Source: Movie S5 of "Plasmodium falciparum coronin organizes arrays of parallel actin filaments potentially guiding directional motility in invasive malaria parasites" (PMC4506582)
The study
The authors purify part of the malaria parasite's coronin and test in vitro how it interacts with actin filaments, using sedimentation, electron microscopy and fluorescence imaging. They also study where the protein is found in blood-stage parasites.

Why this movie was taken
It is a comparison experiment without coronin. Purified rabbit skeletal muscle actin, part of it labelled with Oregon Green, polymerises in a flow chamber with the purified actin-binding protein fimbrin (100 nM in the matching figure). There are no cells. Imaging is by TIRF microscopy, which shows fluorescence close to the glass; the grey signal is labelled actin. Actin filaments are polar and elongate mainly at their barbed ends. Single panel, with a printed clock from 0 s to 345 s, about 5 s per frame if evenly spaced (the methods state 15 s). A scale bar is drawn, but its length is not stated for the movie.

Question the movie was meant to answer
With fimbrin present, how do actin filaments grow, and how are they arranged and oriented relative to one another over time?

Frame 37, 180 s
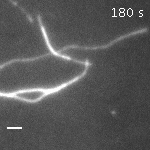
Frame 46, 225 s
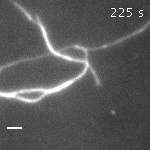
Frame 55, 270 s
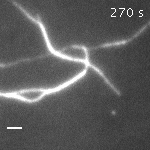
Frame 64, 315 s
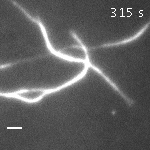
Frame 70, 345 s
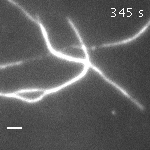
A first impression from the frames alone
A growing barbed end seems to stall once it lies antiparallel against another filament. Between about 205 and 225 s the lower leader reaches the right central arm and turns along it. The inner end of the aligned stretch then stays at almost the same place until about 270 s, while free tips elsewhere keep advancing by more than that stretch's whole length. By eye it stops close to where the short brighter spot (the candidate origin of the central polymer) sat at 50-70 s. The notes say it 'barely lengthened' but do not ask why. A barbed end could stall against a crosslinked overlap, at a sharp bend, or where an opposing filament's end is encountered. The tip may instead have left the evanescent field, or the aligned stretch may be chance overlap. A local block to elongation in antiparallel contacts would help explain why parallel bundles dominate.

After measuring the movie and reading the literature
One antiparallel actin tip stops; two keep growing
In a cell-free film of actin filaments cross-linked by fimbrin, one growing filament end stops for at least two minutes once it is captured beside an older filament, but the other two antiparallel ends that could be measured keep growing, so lying antiparallel is not by itself enough to stop growth.

Actin filaments grow mainly at barbed ends, and fimbrin can tie neighbours together in either polarity. The first reader saw a growing end stop after turning along an older filament and suggested that antiparallel contact blocks growth.

What cannot be tested comes first. Nothing here separates a pause from sticking, capping or joining; that needs two-colour actin. The no-fimbrin movie was too crowded to score.

The stop itself is real. The leading filament of the lower bundle lengthens until 220 s and is captured along the central polymer by 225 s. Its edge then stays between x = 71.2 and 71.9 until the movie ends at 345 s, when about 50 px of growth was due. Other ends in the field grow at 0.43-0.50 px/s, including a later filament of the same bundle. Drift is negligible. A tip lifted steeply from the glass is not excluded, but a difference image shows no continuing track.

The general idea fails its test. Of three measurable antiparallel contacts, one stalls and two grow. In S5 itself, a filament growing inward along the left arm advances at 0.4-0.5 px/s. In S6, which the authors show as antiparallel, the tip advances at 0.33 px/s. An apparent 20-25 s hold there follows a 5 px forward jump and then ends. A mild slowing in S6 is possible; a block is not.

The place may matter. The central polymer lengthens at both ends at barbed-like speed, so it is probably two filaments growing apart, with pointed ends near an early bright spot; the stopped edge lies 2-3 px beyond its centre. Blocking or joining there is possible (about 15%). Against it, fresh brightness runs through the spot, and the same stretch barely moves sideways, so sticking would look alike. Barbed-end pauses that vary with side-binding proteins are known (PMC4375888), and a pause or sticking is the safer choice (about 60%), though two minutes is long and the coincidence with capture is unexplained.

The stub dims by about a third, which leaves slight doubt that it stays whole. Fig. 5d marks the late free tip as the original leader; its smooth emergence, without the jump a released stub would make, favours a follower. The paper reports no stall. What remains new is one unexplained arrest, of a known kind.

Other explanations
1. Antiparallel contact blocks growth generally: about 3%. Needed test: other antiparallel tips. It came out against, 2 of 3 grow. A mild slowing (S6 0.33 against 0.46 px/s) remains possible, but S5's second contact shows none and S6 is saturated.

2. Arrest at opposing pointed ends, by block or barbed-to-pointed joining: about 15%. For: the central polymer lengthens at both ends at barbed-like speed, so is probably two opposed filaments; stop 2-3 px from the origin spot; contour jumps 4.6 px and freezes. Against: fresh brightness runs through the spot to its far side; the same stretch is nearly immobile; the S6 front also jumped about 5 px and then resumed; n=1. Needed test, two-colour actin, cannot be run.

3. Tip left the lit layer or peeled off: about 12%. Against: no continuing track in the difference image of 230-275 s minus 180-195 s. A steeply lifted tip cannot be excluded.

4. Leader unhooked and became the free upper tip after 275 s: about 5%. For: stub step falls by about a third, and Fig. 5d's yellow arrow implies it. Against: the edge remains to 345 s; the free tip emerges smoothly at 0.50 px/s without the 13-px jump of a released stub.

5. Bend alone: about 5%; the tip was about 13 px past it, and a follower's passage does not test the same bend because it went straight on.

6. Drift, repeats, scaling: excluded for the stop.

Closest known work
Nearest: PMC4375888 (opened in passages). Single-filament TIRF; barbed ends grow steadily with occasional pauses, and speed and pausing depend on the side-binding protein; says earlier observers put pauses down to artefacts. Same: barbed-end pausing with side binders present. Differs: no fimbrin, no filament-filament contact or polarity test. Left as new: only one long arrest coinciding with antiparallel capture in fimbrin.
PMC6557641 (opened in passages): fimbrin on two-filament bundles; no tip stall in the passages read.
PMC5404920 (opened by terms): no match in the passage returned.
PMC9478642 (opened in passages): T-plastin bridges both orientations with near-equal frequency; elongation kinetics did not appear in the passages read.
PMC9479110 (opened in passages): fascin bundle growth and interconnection; no antiparallel stall in the passages read.
Ten searches (36 and related) returned no title or opening reporting this arrest. Skau 2011 and Kuhn and Pollard 2005 were not opened.

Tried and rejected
Simple annealing at the near side of the spot: rejected, fresh brightness extends through it.
First edge fit after 290 s failed because of the neighbouring tip; repeated with local background and now works to 345 s.
S6 hold at 105-130 s as a second stall: not kept, because it follows a 5 px forward jump and growth resumes.
Arrival-time map of S1 for stalls without fimbrin: too crowded and mobile to score. S3: crowded, parallel bundle.
Surface anchoring by ridge fluctuation: low at the stall but also toward the crossing, so not decisive.
A new filament appears at x about 103 in the same frame as the stop (225 s), left end fixed, right end growing; no causal link shown.

